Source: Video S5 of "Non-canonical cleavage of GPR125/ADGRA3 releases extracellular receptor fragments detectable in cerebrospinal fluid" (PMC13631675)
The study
The authors express tagged human GPR125 in cultured cells and ask how the receptor is processed and where its N-terminal and C-terminal parts are located.

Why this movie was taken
It follows receptor labelled on living cells, without permeabilization. HEK293T cells transiently express human GPR125 with an N-terminal FLAG tag and an α-bungarotoxin binding site in extracellular loop 2. Cells were stained on ice; imaging began at room temperature, then the chamber was turned up to 37°C. Red: FLAG tag (anti-FlagM1 plus Alexa Fluor 568 secondary antibody), reporting the N-terminal part. The loop 2 (Alexa Fluor 488) and Hoechst nuclear labels are not shown here. Single panel, spinning disk confocal, 63x objective. The paper calls this the lower acquisition speed series; frame interval and total duration are not stated and no clock is printed. Scale bar probably 10 µm, as in the related figure.

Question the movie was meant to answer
Where is the N-terminal label in and around the cells, and does its distribution change over time after warming?

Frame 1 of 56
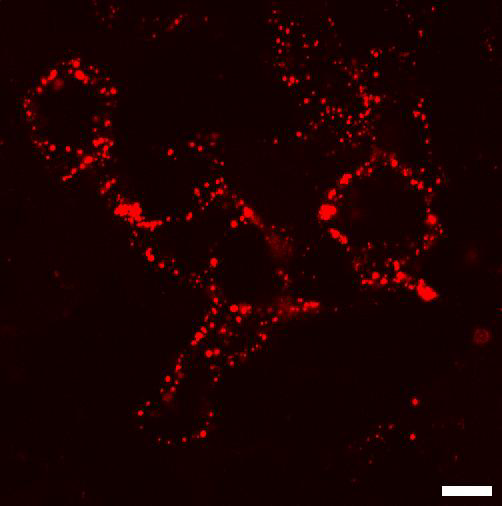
These HEK293T cells carry human GPR125, an adhesion GPCR whose large extracellular N-terminal region is anchored by a seven-helix membrane domain. In many adhesion GPCRs, the GAIN domain cuts itself and the two fragments stay attached non-covalently, so the N-terminal part can in principle part from the rest; for GPR125 such a cut has been suggested from fragment sizes but its site is not pinned down (PMC12059339). The FLAG antibodies reached only receptor exposed at the surface of intact cells, so this label follows a surface cohort and not newly made receptor. Cold staining largely stalls endocytosis; warming should let traffic resume, and GPR125 is reported to internalize constitutively through clathrin (PMC12059339).

At the start, the N-terminal label lies mostly at or close beneath the cell borders: puncta outline several cells like beads, with larger clusters at some margins and cell–cell contacts. The dark centres are mostly nuclei, so label taken into the thin shell of cytoplasm would still look peripheral. Against the outlines in the companion loop 2 movie of the same cells, some puncta already sit inside, notably in the cytoplasm of the lower cell; they could be early uptake or obliquely cut membrane. The scattered puncta in the upper cell group probably lie on membrane cut at a glancing angle. Receptor clustering or crosslinking by the two antibody layers could make the label punctate. An isolated pair of spots shows no loop 2 label, so it is more likely antibody aggregate or shed N-terminal material than intact receptor.

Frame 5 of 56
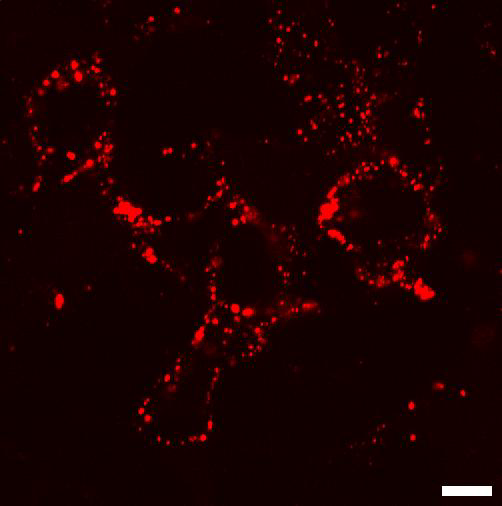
The labelled receptor cohort is still largely at or near the cell surface, but it is being rearranged there. The largest clusters hold their places at cell margins and contacts, while small puncta between them shift, and some margins become sparser. On the rounded cell, puncta beside the big cluster have drawn into a nearly continuous patch, and that margin gets brighter by about a quarter. This fits lateral coalescence, perhaps helped by antibody crosslinking. The nuclei stay dark, as expected, but that does not measure uptake, since vesicles would collect in the narrow cytoplasm beside the membrane; the chamber may still be cool.

Bright particles turn up at changing positions away from the labelled cells, over unlabelled neighbours and open ground, as expected of material drifting through the focal plane. They carry no loop 2 label, so they are probably antibody aggregates or N-terminal material without its receptor; such clumps being present this early makes leftover antibody the simpler guess. By contrast, two of the isolated spots noted earlier barely move, so they are probably stuck to the substrate or to an unlabelled cell.

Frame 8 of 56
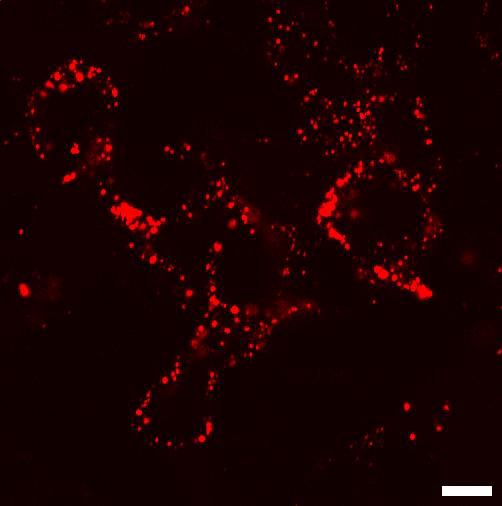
The cells still hold most of the labelled N-terminal part at or near their edges, where neighbouring patches continue to merge. The mass at the left contact brightens by about a quarter. In the lower part of the rounded cell, scattered puncta draw into a compact patch beside the large cluster at its tip; the loop 2 outline passes about 2 µm beyond this patch, so it lies inside the cell's contour, on obliquely cut membrane or just beneath it. The short bridge at the base of the left cell thins, leaving a bright spot at its outer end. Loop 2 still marks the whole process there, so the label has gathered along it and the process has not simply left the focal plane.

Uptake is possible but unproven. A blurred spot that first looked internal to the rounded cell has brightened, but it overlies the nucleus and has no loop 2 label, so it may be a particle above or below the cell.

Away from the labelled cells, bright irregular particles change position and number from frame to frame, while the pair of fixed spots stays in place. Such abrupt jumps fit drifting aggregates, and no particle can be seen detaching from a cell, so they do not show shedding of the N-terminal part.

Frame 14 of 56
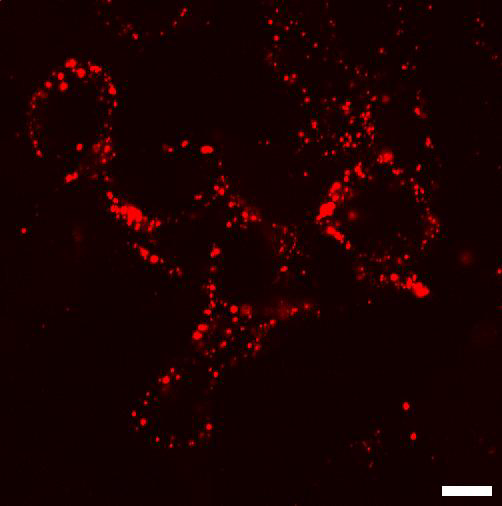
The labelled receptor cohort stays mostly at or near the cell surface, but its finer puncta keep thinning and regrouping. The lower cell loses much of the string along its right margin and is left with fewer, separate spots, while the upper group's scattered puncta become sparser and somewhat clumpier. Loop 2 still draws the lower cell's right margin as a thin line, so the membrane has not left focus; lateral coalescence, uptake, release or bleaching could each thin the label.

The compact patch in the lower part of the rounded cell did not last: that area loses about half its label within a few frames as the patch breaks into smaller puncta, while the tip cluster holds its place and dims slightly. The coalescence there was therefore reversible, or the patch left the section.

The blurred spot over the rounded cell's nucleus barely moves. More puncta now lie just inside the rounded cell's outline than at the start, as early endosomes would, but the number is small and focus could still contribute. Bright particles away from the cells, including a curved one beside the central cell, come and go within a frame or two; this again suggests drifting material, not demonstrated shedding.

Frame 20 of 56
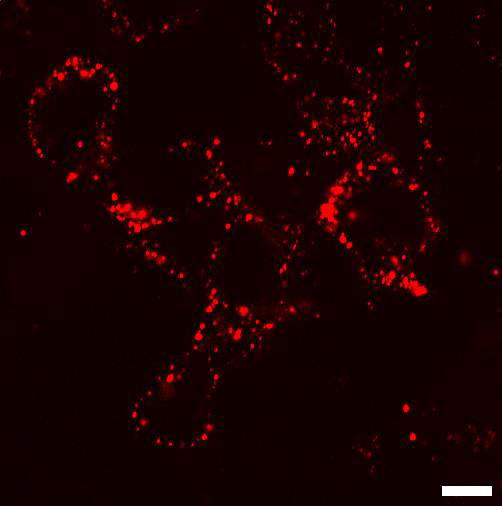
The labelled receptor cohort keeps regrouping, and one large cluster now loosens. At the left contact, the single dense mass separates over several frames into distinct neighbouring puncta. Its total signal is almost unchanged as it opens, so this is dispersal of a packed assembly of patches and not loss of label. On the rounded cell, the big margin cluster looks more compact but is no brighter overall, while the streak below it breaks into separate spots. The tip cluster has dimmed by about a quarter since the start, even as small puncta gather beside it. Along the right edge of the central cell, loosely scattered puncta fall into a file, probably as that margin shifts or its membrane turns edge-on. Cortical remodelling, membrane ruffling or traffic just under the membrane could drive these changes.

Nuclei remain dark and the rounded cell's spot over its nucleus stays put. Some puncta lie inside the rounded and left cells' loop 2 outlines, so uptake is plausible, but this channel alone cannot separate vesicles from membrane cut obliquely. A bright clump above the central cell lacks loop 2 label and is gone a frame later, as drifting material would be; its origin on a cell is not shown.

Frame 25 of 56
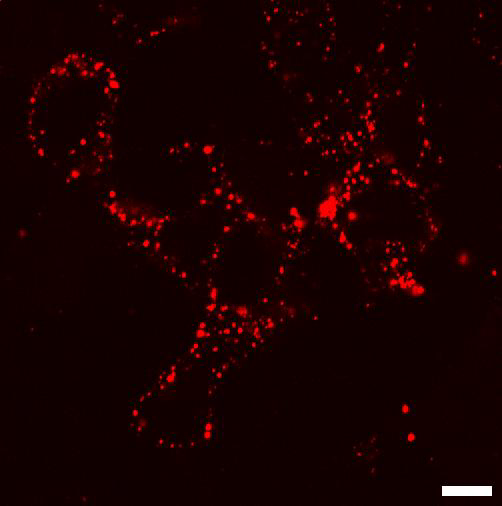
The labelled receptor keeps redistributing, with dispersal in some places and gathering in others. In the upper cytoplasm of the lower cell, under its contact with the central cell, a few large clusters give way over several frames to many small puncta. Loop 2 outlines this area on its sides, so these puncta lie within the cell's contour, either in vesicles or on obliquely cut membrane. The left contact loosens further and now also loses about a third of its label. Loose assemblies of patches coming apart, with some material leaving the membrane, would explain this; movement out of focus could add to it.

Labelled material also appears in the gap between the rounded and central cells. Puncta first lie beside the rounded cell's big cluster, reaching toward its neighbour; one frame later a bright clump sits at the central cell's upper right margin. The clump carries no loop 2 label, so it is probably drifting material that touched there and not a receptor patch handed from cell to cell. The big cluster keeps its total signal.

The spot over the rounded cell's nucleus looks sharper and brighter but has not moved, as a fixed particle gathering label or coming into focus would. In the left cell, a punctum lies well inside the outline, several micrometres from the membrane, which fits an endosome.

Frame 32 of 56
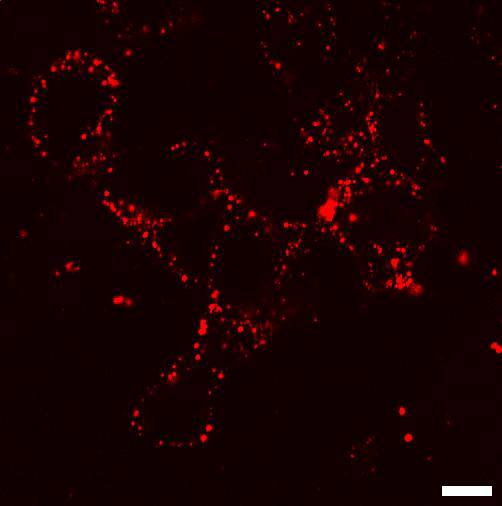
The labelled cohort keeps breaking up and regrouping. In the lower cell's upper cytoplasm, the field of puncta becomes sparser and hazier over several frames, while two neighbouring spots on its left margin draw into one elongated patch in the last frame. That patch coincides with loop 2 label on the outline, so lateral clustering in the membrane fits it; the thinning could reflect material moving out of the section, dispersal, or onward traffic. The rounded cell's big cluster lengthens along the margin, and its far side holds fewer puncta. Its tip cluster keeps fading, to a little over half of its starting signal.

The clump on the central cell's upper right margin is gone one frame later, as drifting material would be. A short row of small puncta remains, pointing toward the rounded cell, perhaps on a thin process.

A new particle away from the labelled cells lingers for three frames, suggesting slow drift or weak attachment; its origin is unseen. The spot over the rounded cell's nucleus remains fixed. In the left cell, a string of puncta now runs two to four micrometres inside the right side of its loop 2 outline, and a deeper punctum persists. Uptake of some N-terminal label is therefore likely, although the nuclei stay dark.

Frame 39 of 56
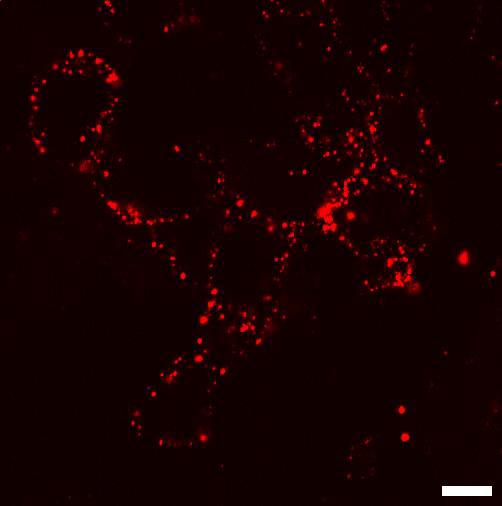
The labelled receptor cohort keeps remodelling, and several neighbouring spots now draw together. At the lower cell's bottom right margin, a pair of spots gives way to one. The elongated patch on that cell's upper left margin becomes a rounder spot, and brighter spots reappear in the hazy field in its cytoplasm, so the earlier thinning need not mean loss. Lateral clustering at the membrane, and fusion or movement of vesicles inside, could explain this; focus drift could contribute. The rounded cell's big cluster instead opens into lobes and separate spots, and its tip cluster dims further, to less than half of its starting signal.

At the left contact, a short row of puncta lengthens and then holds. It follows the border between two labelled cells, which loop 2 has marked from the start, so label is becoming distributed along an existing contact and not along a newly extended process.

Very bright clumps drift past, and single particles briefly lie against that contact without staying; the clumps lack loop 2 label, so they do not show receptor shed there. The particle just outside the rounded cell stays put and keeps brightening. It lies over the nucleus of an unlabelled neighbour and has no loop 2 label, which suggests an attached aggregate. The string of puncta inside the left cell's outline persists, as endosomes would.

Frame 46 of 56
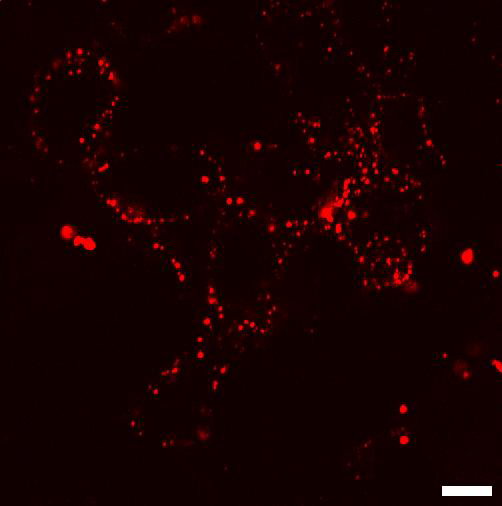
The labelled receptor cohort keeps dispersing and regrouping, and less of it now marks the cell outlines. In the lower cell, just beneath its border with the central cell, the hazy field thins and its puncta line up into a curved file that then holds for several frames, on membrane or in vesicles close under it. On the rounded cell, the compact patch near the tip loosens again into scattered small puncta, and the tip cluster is down to about a third of its starting signal. The row at the left contact persists along the cell–cell border.

A bright spot appears inside the cell above the left contact and stays put. It lies between the nucleus and the right-hand membrane, roughly 4 µm in from the loop 2 outline, and it carries loop 2 label too. An endosome holding both parts of the receptor is the best reading, though membrane above or below the section cannot be fully excluded. The spot over the rounded cell's nucleus is still fixed.

The lower cell's outline is fainter and its bottom right spot has blurred. Loop 2 still draws much of this cell's margin as a thin line, so defocus alone does not explain the dimming; label has probably left the membrane or bleached.

Large bright clumps appear again away from the cells, without loop 2 label, and move or change between frames, as drifting aggregates would; no release from a cell is visible.

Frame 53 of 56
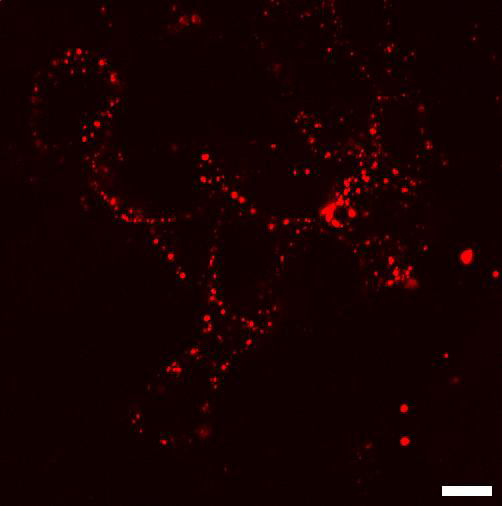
The labelled receptor keeps exchanging between scattered and gathered states while the outlines go on fading. Near the rounded cell's tip, the scattered puncta thin out, and the tip cluster itself is now about a quarter of its starting signal; the big cluster opens into a partial ring. The central cell's left margin fills with a file of puncta along its loop 2 border, but the curved file at its base breaks into small groups. Cortical or membrane movement carrying patches along could explain the surface changes.

In the cell above the left contact, the bright spot is still in the cytoplasm, several micrometres inside the loop 2 outline, and more puncta have joined it there, with only a few on the margin itself. Several carry loop 2 label as well. Their number and depth fit endosomes better than surface patches, so in this cell some N-terminal label has probably been taken up together with the rest of the receptor. In the left cell, puncta likewise sit well inside a loop 2 outline that now carries little N-terminal label.

Beside the left contact, multilobed clumps linger and rearrange for several frames, slipping out of focus once, before vanishing: this material may be tumbling slowly or loosely tethered. It has no loop 2 label, and its release from a cell is not seen.

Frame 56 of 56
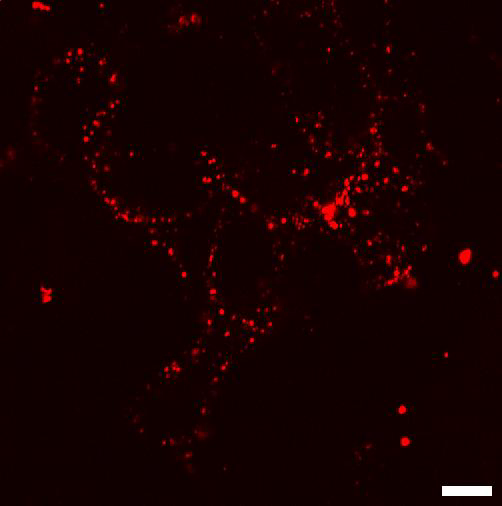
The labelled receptor ends the movie with less of it on the cell outlines and some of it probably inside. The rounded cell's partial ring closes again into a compact mass, while more puncta gather in the gap toward the central cell, perhaps on a process joining them. In the cell above the left contact, the bright spot gives way to several puncta that still lie about 2 to 4 µm inside the loop 2 outline; splitting or movement of endosomes would look like this. The left cell shows the same pattern, with puncta beside its nucleus and a loop 2 outline nearly bare of N-terminal label on its far side. The row at the left contact persists. Puncta beneath the lower cell come and go, so a thin process or membrane is probably crossing the focal plane.

Nuclei remain dark, which says nothing against uptake into the cytoplasm. Irregular clumps without loop 2 label drift past with no visible release from a cell. The N-terminal label therefore shows surface remodelling, loss from the outlines and likely partial uptake; several inner puncta still carry loop 2, so at least there the two parts have not visibly separated.

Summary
GPR125 is an adhesion GPCR with a large extracellular N-terminal region and a seven-helix membrane domain. FLAG antibody added to intact cells marked a surface cohort of the N-terminal part; warming should let membrane traffic resume, and GPR125 is reported to internalize constitutively through clathrin (PMC12059339). No clock is shown, so times are frame numbers. The companion loop 2 and nuclear movies of the same cells supply the outlines used here.

At frame 1, the label lay as puncta and large clusters at or just under the cell borders; the dark centres are mostly nuclei. Between frames 14 and 20, the mass at the left contact opened into separate puncta with almost no loss of signal, then lost about a third by frame 25. The rounded cell's cluster opened (frame 53) and closed again (frame 56). Such reversible assembly fits patches carried by membrane and cortex, with antibody crosslinking probably contributing.

Total bright N-terminal signal fell by nearly half by the end, and label on the outlines of three cells by about 30–57%. The rounded cell's tip cluster faded steadily to about a quarter. Puncta lay well inside the loop 2 outline in the left cell (from about frame 25) and in the cell above the left contact (frames 43–56). Bright clumps without loop 2 label drifted by from about frame 5 on; the largest came after frame 35.

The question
The movie answers this largely. The N-terminal label starts at cell borders and contacts, with a little already inside and some isolated spots elsewhere. Its distribution changes: clusters loosen, outlines lose label, and puncta 2–5 µm inside two cells make partial uptake likely. Some of these still carry loop 2, so both parts of the receptor can be together there. Much label remains at or near the borders at the end.

It does not show how much of the lost edge signal was taken up. Release, bleaching and small focus changes remain possible; loop 2 dims too, so the loss is not specific to the N-terminal part. The loop 2 outlines stay about equally thin in the cells measured, so strong defocus is unlikely, but the rounded cell's nucleus shrinks in section, so its extra puncta over the nucleus are ambiguous. No particle visibly leaves a cell. Without timing or temperature, changes cannot be tied to warming.

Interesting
1. Receptor clusters are reversible: the left-contact mass disperses with its signal conserved (frames 14–20) and the rounded cell's cluster opens and recloses. This could mean weakly held patches at contacts or cortex. Confidence: moderate. Test: monovalent anti-FLAG fragments, z-stacks, actin inhibitors and a contact marker.

2. A bright punctum carrying both labels appears about 4 µm inside the cell above the left contact (frames 43–53) and gives way to several inner puncta. This could be an endosome holding receptor whose parts are still together. Confidence: moderate. Test: early endosome markers, z-stacks and an acid wash to strip surface label.

3. Fixed spots without loop 2 label brighten while the cells dim: the isolated pair, the spot over the rounded cell's nucleus and the particle over an unlabelled neighbour. Uniform bleaching alone therefore cannot explain the dimming. These spots may be antibody aggregates gathering label, released N-terminal fragments, or particles entering focus. Confidence: low on cause. Test: secondary-only and untransfected controls, z-stacks, and measurement of FLAG in the medium.

